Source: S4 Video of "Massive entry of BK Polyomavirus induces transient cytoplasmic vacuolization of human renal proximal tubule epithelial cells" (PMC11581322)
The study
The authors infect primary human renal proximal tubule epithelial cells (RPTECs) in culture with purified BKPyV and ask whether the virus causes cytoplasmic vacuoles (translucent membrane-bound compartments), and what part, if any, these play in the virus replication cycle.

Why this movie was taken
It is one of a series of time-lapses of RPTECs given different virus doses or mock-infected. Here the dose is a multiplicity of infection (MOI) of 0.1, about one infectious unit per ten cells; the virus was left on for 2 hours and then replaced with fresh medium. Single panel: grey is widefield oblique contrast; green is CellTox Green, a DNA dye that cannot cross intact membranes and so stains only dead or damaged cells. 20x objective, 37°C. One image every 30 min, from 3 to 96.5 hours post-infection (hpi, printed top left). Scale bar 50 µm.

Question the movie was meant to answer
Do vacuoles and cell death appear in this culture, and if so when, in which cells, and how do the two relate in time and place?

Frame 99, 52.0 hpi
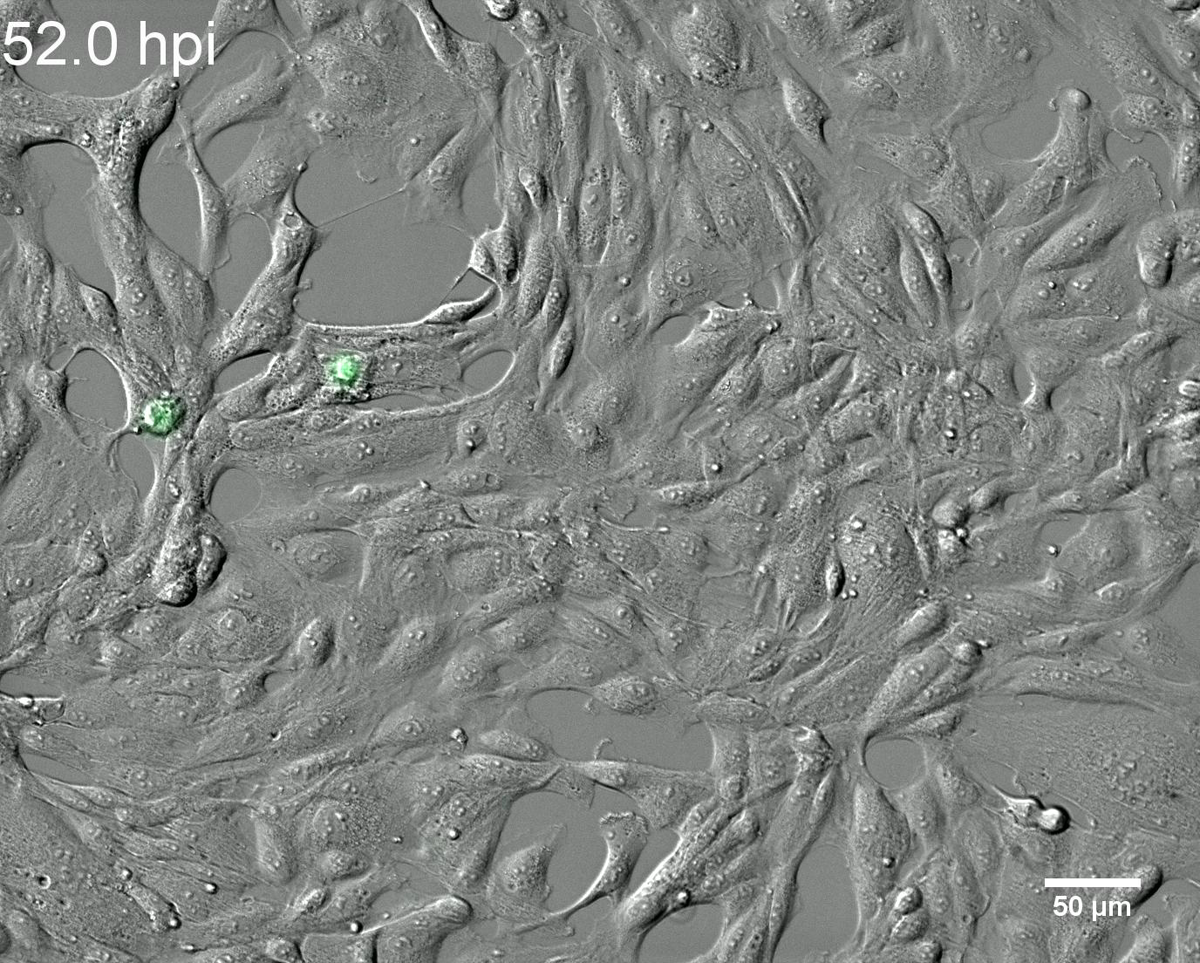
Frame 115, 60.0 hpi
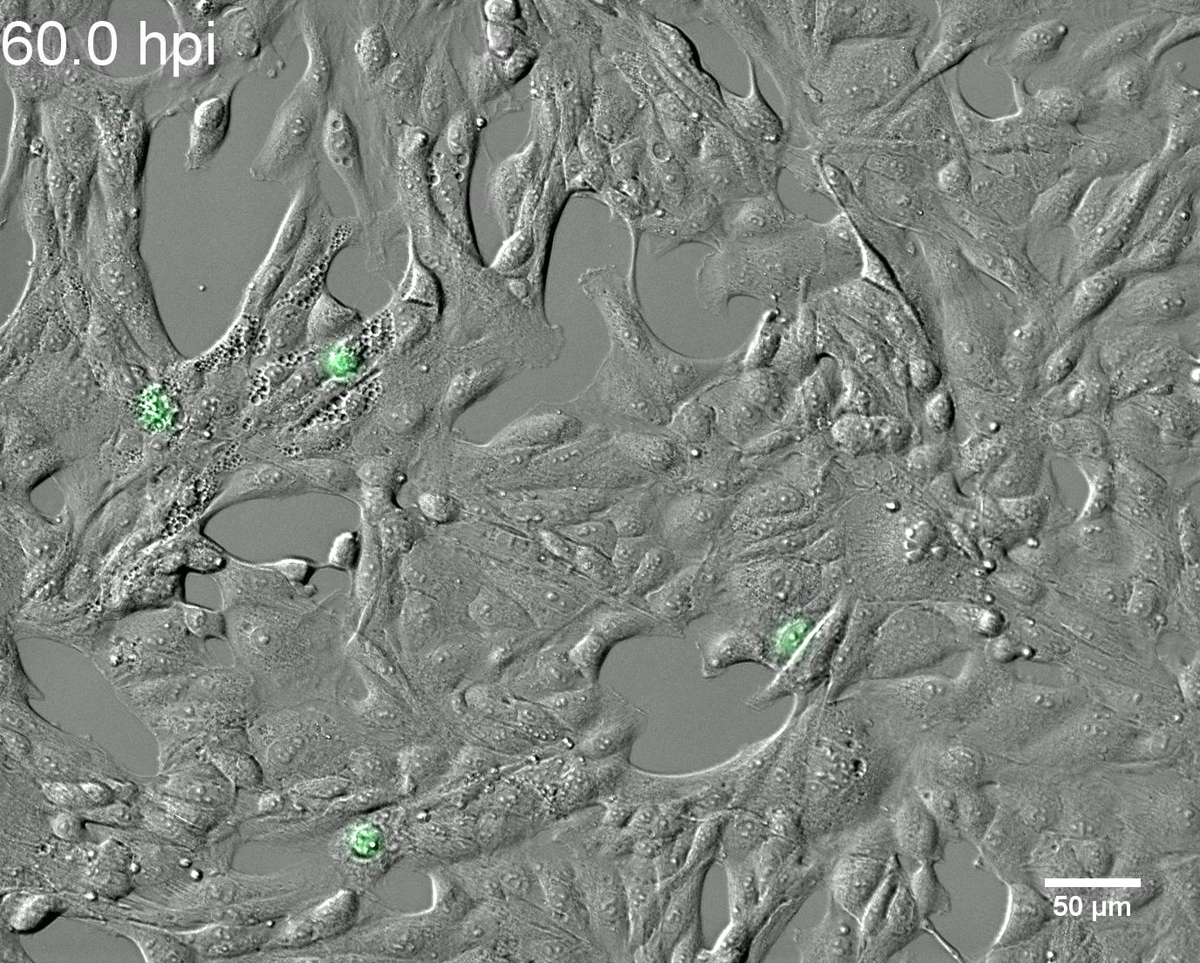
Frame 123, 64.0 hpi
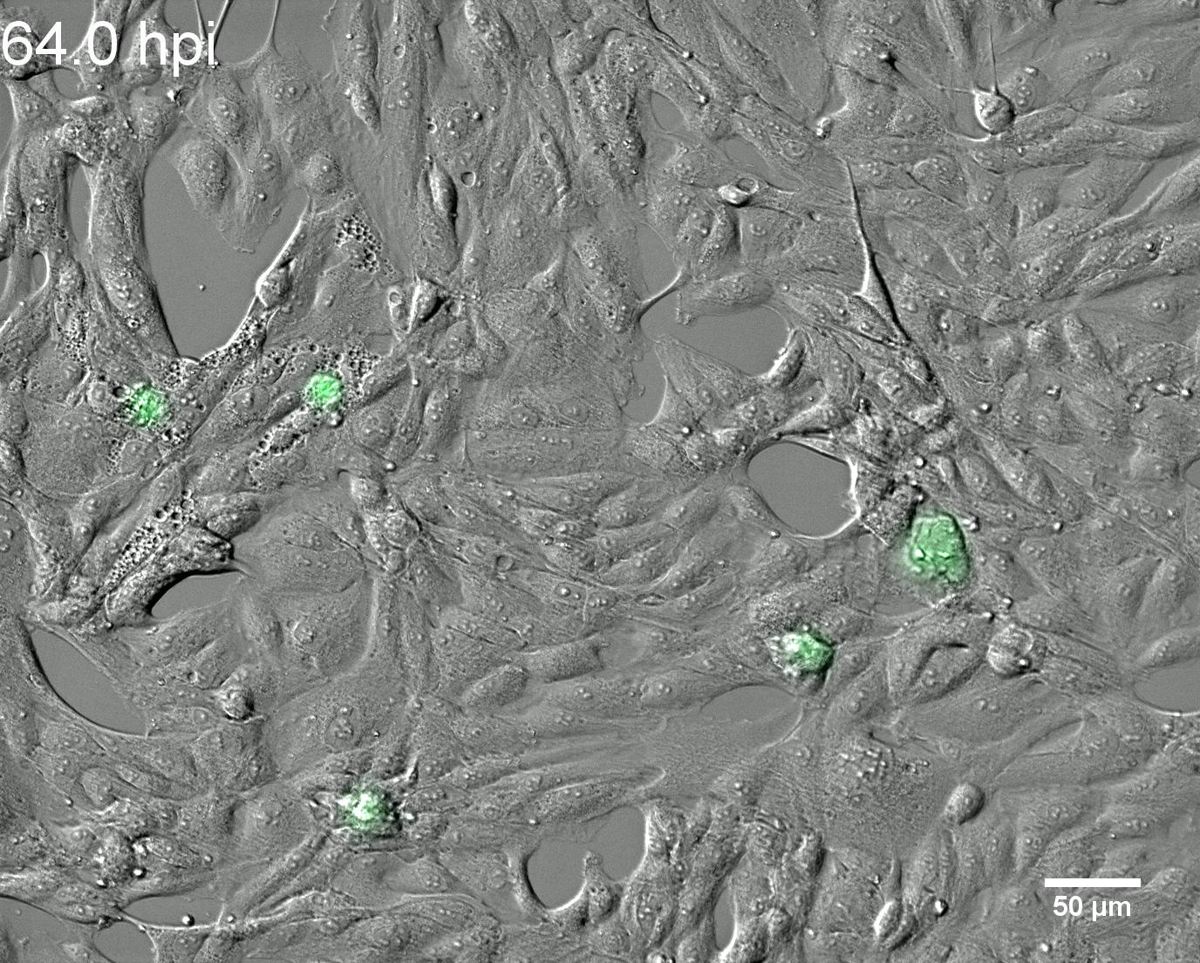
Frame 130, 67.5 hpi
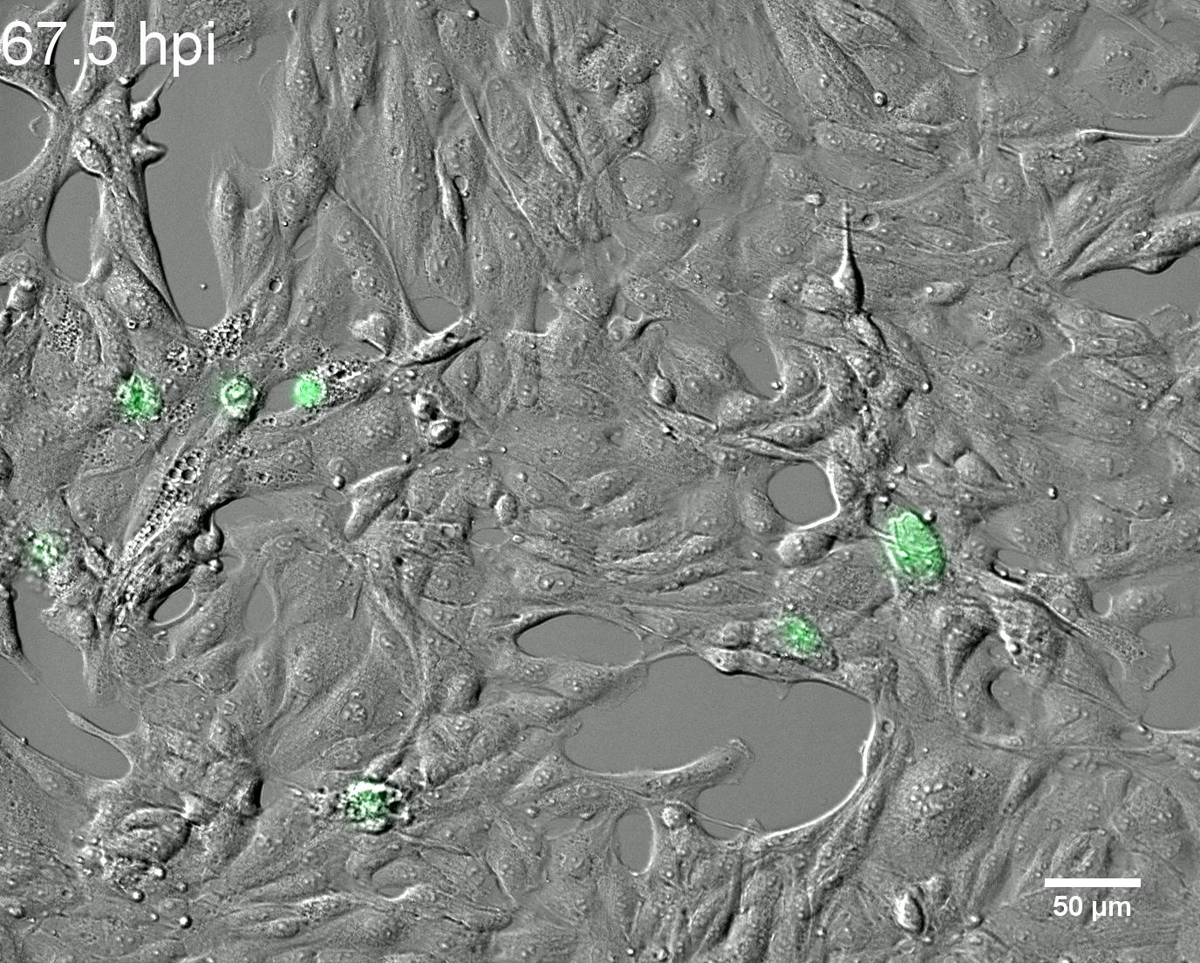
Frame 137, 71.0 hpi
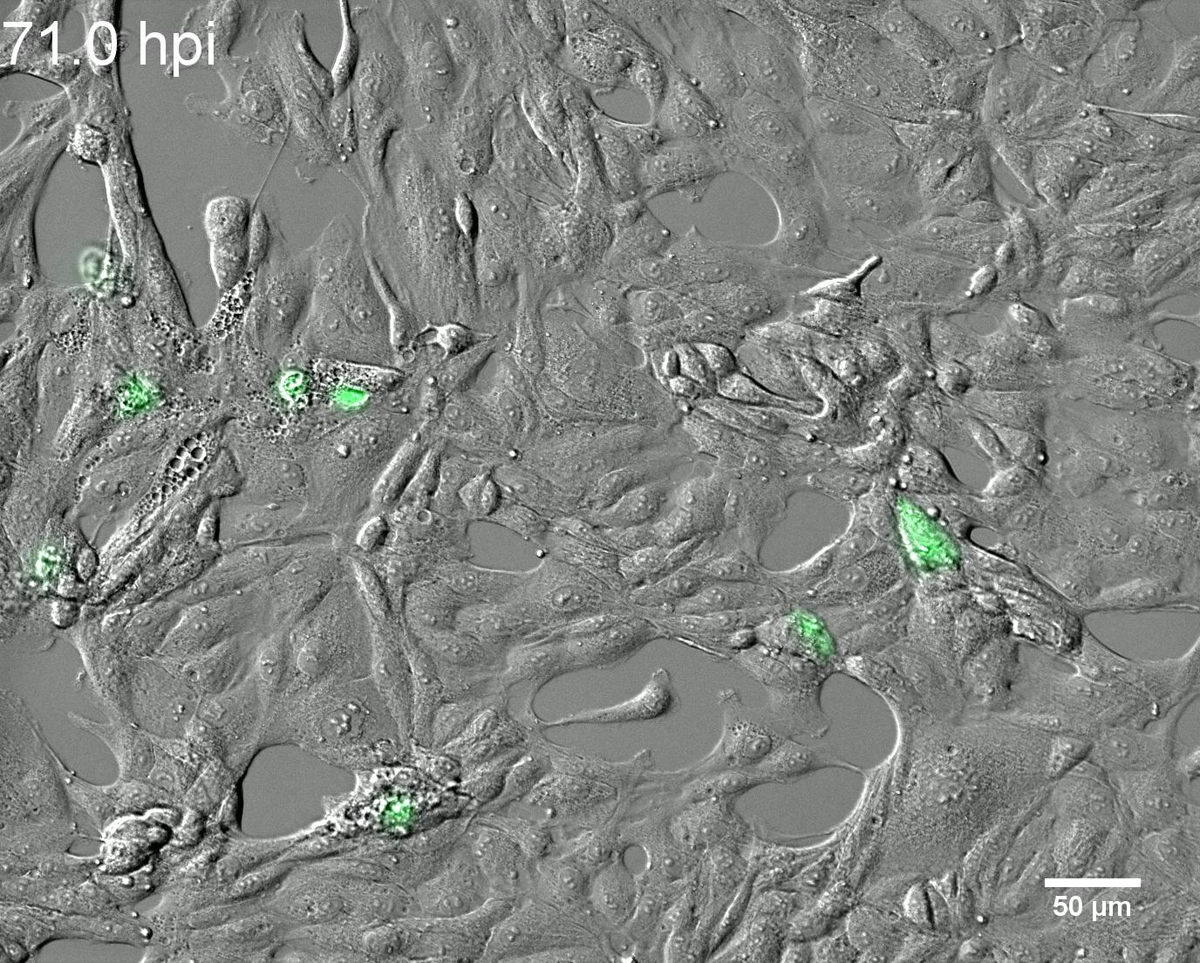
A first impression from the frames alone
Living cells next to corpses fill with vacuoles, as a repeated post-lysis bystander response. Seen: after membrane rupture marked by CellTox, adjacent CellTox-negative cells become pitted and then packed with translucent compartments. This happens at several separate places (about 52.5-57.5, 70-71, 77.5-78, 84-89 and 93-94.5 hpi). Before about 48 hpi no cell is packed, although the inoculum had been present since the start. Known from the notes: at MOI 200 vacuoles come within hours, and neutralizing antibody keeps vacuole-like texture low at MOI 0.1. Inference: vacuoles report a high local dose of released progeny virus being endocytosed, and are not an intrinsic step of replication in the vacuolated cell.

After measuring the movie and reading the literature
Neighbours of dying infected cells fill with vacuoles
Around most of the early deaths in this infected kidney-cell culture, living cells touching the corpse filled with bubble-like compartments within about 12 hours while distant cells did not; the source paper already reports this and explains it by uptake of virus released from the dead cell.

The claim I keep: in this one field, 9 of 12 late deaths up to 81.5 hpi had more vacuolated tissue around them within 12 h than random distant points, and 6 of these (5 separate foci) were clean new onsets. Three had vacuoles beforehand, and three deaths gave no significant halo, one of them a giant cell whose neighbour packed only about 30 h later. The first reader's observation is confirmed as a usual, not invariable, response.

By eye the sequence is plain. The first late corpse appears at 49.5 hpi; living neighbours are pitted within about an hour and honeycombed in roughly 5-8 h. The same follows at the lower left, left edge, top edge and centre right. A texture classifier trained on other movies shows vacuolated area clustered within about 50 um of corpses, nearer than shifted corpse positions at 10 of 11 times. Removing all green-stained pixels lowers the values but keeps the gradient, except at 56.5 hpi. By the last frame some vacuoles lie 75-150 um away.

Controls mostly agree. Mock corpses have no consistent halo; MOI 1 repeats it clearly, MOI 10 weakly; at MOI 200 early vacuoles are mostly unrelated to corpses, as expected when the inoculum itself is taken up. One check came out weaker than I first wrote: in S6, by eye, about 2-4 of 8 corpses with neutralizing antibody and about 6-8 of 16 without have a vacuolated neighbour. Patches look smaller with antibody, but the fraction does not separate the halves. The stronger antibody evidence is the paper's S9 Fig at MOI 1, which has a control antibody.

Seen, then, are order and closeness. That released virions are the agent and are endocytosed is not visible in this movie; it rests on the controls and on the paper's virus, VLP and antibody experiments. Nor are the vacuolated cells all uninfected bystanders: the paper counts 57% with LTag and 29% with nuclear Vp1. Some may have carried the inoculum already. Onset timed to a neighbour's lysis at different clock hours still argues against an intrinsic replication step.

None of this is new. The source abstract, results and discussion state that lysis precedes late vacuolation, chiefly in directly neighbouring cells, and attribute it to high local progeny dose; Figs 1, 9, 10 and S9 were opened, S8 was unavailable. The SV40 precedent dates from 2016 (PMC4807364). Left as new are a distance scale, a delay and a few silent corpses, most simply cells that were not producing virus.

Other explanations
(1) Any dead cell makes neighbours vacuolate: about 4%. For: in S6 at 82 hpi, between the film-strip lines, I count by eye about 2-4 of 8 corpses with a vacuolated neighbour with antibody and about 6-8 of 16 without; the fractions do not differ, only the size of the vacuolated patches, which looks smaller with antibody. Against: mock, pre-40 hpi corpses in S4, S9 Fig with control antibody.

(2) Neighbours belong to the same infected cluster and vacuolate as a late step of their own replication: about 7%. For: 57% LTag, 29% Vp1; 3 of 12 deaths occurred in already vacuolated surroundings. Against: 6 onsets follow a neighbour's lysis at different clock times from 49.5 to 77.5 hpi; VLPs suffice in the early wave (paper).

(3) Texture, focus or confluence artefact, or the corpse's own debris: below 1%. Excluding dilated green pixels lowers the near-corpse values but leaves the gradient; honeycomb cells are plain by eye.

(4) Reverse order, vacuolated cells die: below 1% for the 4 clean onsets with a sampled value before death (0.0% at -4 h); not excluded for the 3 pre-vacuolated deaths or after 82 hpi.

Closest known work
Nearest: PMC11581322 (source, opened in passages) reports the same observation, controls and explanation. Left as new: only a distance scale, a delay, and the 3-of-12 count of non-triggering deaths in one field.
PMC4807364 (SV40, mBio 2016, opened in passages): late vacuolization is an acute response to released progeny binding GM1; early and late vacuoles are one process. Differs: SV40, CV-1 cells, GM1, virus not seen in vacuoles; in the passages read the cue is bulk medium at MOI 10, not one neighbour's lysis.
PMC7650553 (SV40 Ras-MAPK, abstract only): signalling for vacuolization, cell death and release.

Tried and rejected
A dark-pit counter rose nearly as much in mock and was dropped. A full classifier pass returned nothing and was replaced by every second frame from 102 on. My first event table used 8 chosen deaths and did not exclude green pixels; it is superseded by all 12 deaths with green excluded. My first statement that antibody removes most halos in S6 did not survive a corpse count and is withdrawn. S6 could not be quantified by classifier: low resolution, a film-strip overlay, and different contrast in the two halves. The fate of vacuolated cells was not tracked.

